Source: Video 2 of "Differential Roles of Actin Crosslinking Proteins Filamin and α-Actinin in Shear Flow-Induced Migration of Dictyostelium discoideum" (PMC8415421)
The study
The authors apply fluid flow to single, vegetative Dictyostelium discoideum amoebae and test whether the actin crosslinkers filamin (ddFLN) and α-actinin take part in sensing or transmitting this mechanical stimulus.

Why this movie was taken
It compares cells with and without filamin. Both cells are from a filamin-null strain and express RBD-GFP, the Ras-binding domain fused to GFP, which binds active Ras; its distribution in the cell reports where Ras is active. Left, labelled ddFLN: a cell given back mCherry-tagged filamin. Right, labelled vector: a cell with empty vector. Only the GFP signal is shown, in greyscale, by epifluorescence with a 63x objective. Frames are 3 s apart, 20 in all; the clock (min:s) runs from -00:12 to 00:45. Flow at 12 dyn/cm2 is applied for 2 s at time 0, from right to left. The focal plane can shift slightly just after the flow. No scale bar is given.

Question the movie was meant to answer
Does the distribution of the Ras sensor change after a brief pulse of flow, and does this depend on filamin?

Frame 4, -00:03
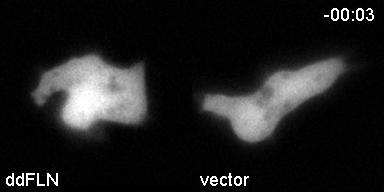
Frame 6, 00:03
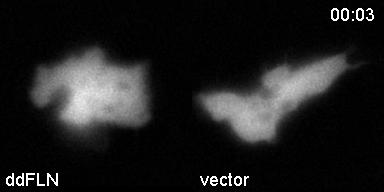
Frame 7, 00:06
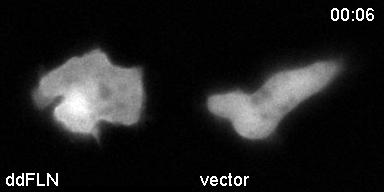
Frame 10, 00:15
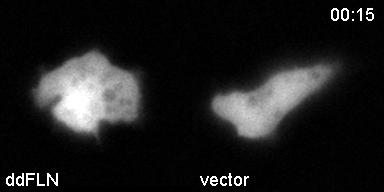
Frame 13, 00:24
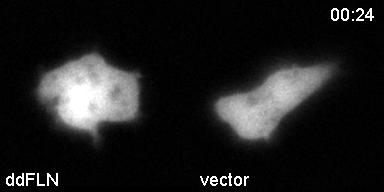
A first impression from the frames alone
A directional push gives a brief Ras response on several sides of the cell, and only in the cell with filamin. At 6 s RBD-GFP lines several margins of the rescued cell while its interior dims. The rim weakens at 9 s and is gone by 12 s. It does not mark the upstream or downstream side, although the flow had one direction. This suggests the push triggers an excitable, cell-wide Ras switch and is not read locally as a direction. The null cell deforms as much or more, yet its sensor stays cytosolic, so deformation alone does not seem sufficient. The caution is that the rim is clearest in a single, unusually sharp frame just after a blurred one, in one cell.

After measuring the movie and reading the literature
Brief flow pulse activates Ras around the cell
In the one filamin-rescued amoeba shown, a two-second push of fluid is followed by a brief gathering of the Ras sensor along every margin that can be measured, including the side facing the flow; the source paper already describes this global response and shows it is weaker, not absent, without filamin.

What could not be tested comes first. This movie has one rescued cell and one null cell, no inert marker in the same cell and 3 s frames. The cause of the rim is therefore inferred, its downstream side cannot be measured, and excitability is not tested.

What is seen: in 1 of 1 rescued cell the cortex brightens relative to nearby cytosol at 6 s, less at 9 s, and is back by 12 s. This holds in 12 of 12 choices of window and outline threshold, and on the upper and right margins alone. It is faint: the median rim never outshines the cytosol. One cytosol box drops 20% and recovers while total GFP is unchanged; another box drops and does not recover, and the first dims again late without a rim, so the rim is the better evidence.

Focus was the obvious danger, since a blurred frame precedes an unusually sharp one. Matching sharpness in either direction does not remove the difference. In Video 6 a non-recruited reporter in a null cell passes through the same focus change with no rim at 6 s, although its index drifts up at 9-12 s, so this control is supportive and imperfect. The measure detects folic-acid responses in 5 of 5 cells.

Three corrections. The upstream margin is marked as strongly as the top. The null cell does not deform more, so this pair cannot separate deformation from signalling. And the null cell is not strictly silent: a rise of about 0.02, at the noise limit, appears in every setting.

The supported part of the interpretation is already in print. The source paper states that brief shear flow gives a transient global response with Ras at the cortex and that bias comes afterwards, citing Artemenko et al. 2016, which I could not open. Figure 2 plots the response and its filamin dependence in 32 rescued and 35 null cells at this shear. Null populations respond less, not never: 0.06 against 0.20 over basal at 12 dyn/cm2, 0.16 against 0.23 at 45. Figure 5C shows a null cell with a Ras rim on several sides while a second protein in that cell stays cytosolic, close to the control the first reader asked for and against 'only with filamin'.

What remains unplotted is the response by angle. The upstream rim fades last in this one cell, but its baseline shifts too. Sound observation, known effect, low interest.

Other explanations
1. Refocus or flattening alone (0.08). For: blur then sharpest frame; outline area up 12% from frame 5 to 7, which may add to the dimming. Against: blur and sharpen matching; frame 8 is raised at ordinary sharpness; the fln- reporter cell goes from slope 6.1 to 11.1 with index -0.102 to -0.098. Weakness of that control: one cell, another protein, 45 dyn/cm2, and its index then reaches -0.070 and -0.060 at 9-12 s (upper sector -0.086 to +0.011), within its own range before flow (-0.049 to -0.102).
2. Spontaneous Ras patch coinciding with the pulse (0.03). For: patches occur before stimulus in Video 4. Against: many sectors at once, at the population peak time.
3. Response biased towards the flow (0.07; compatible with a global first phase). For: the right margin stays raised longest: -0.124 before, -0.036, -0.071, -0.091, -0.046, -0.064 at 6-18 s, while the upper margin is back to about -0.10 by 15 s. Against: at 6 s upper and right rise alike; right settles at a new baseline near -0.08; downstream not measurable; one cell.
4. Filamin strictly required (0.02). Against: fln- population responses, fln- cell with an RBD rim, and a small rise in this null cell.

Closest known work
Nearest opened: PMC8415421, the source itself. Same cells, stimulus and sensor; states the global first response and plots its size, time course and filamin dependence. Left over: only the response by angle to the flow, seen here in one cell. Artemenko et al. 2016, cited there as the origin: not returned by my searches, NOT opened, known only through the source's text. PMC3919814 (passages read): flow-directed migration needs PKD2; continuous flow, no Ras signal in those passages. PMC6413885 (keyword reading): excitable STEN and CEN networks; no shear-flow test found. PMC6432713 (abstract only): Ras intrinsically excitable; no flow.

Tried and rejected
Fixed-depth rim/interior ratio: rises 0.529 to 0.601 in frame 7 but follows sharpness; replaced. First local-peak measure: missed a visible rim, negatives discarded. Left and lower diagonal sectors: geometry unreadable. Right-hand cytosol box: no recovery, counted against. 'No response in the null cell': softened after a check. Searches for the 2016 paper did not return it.

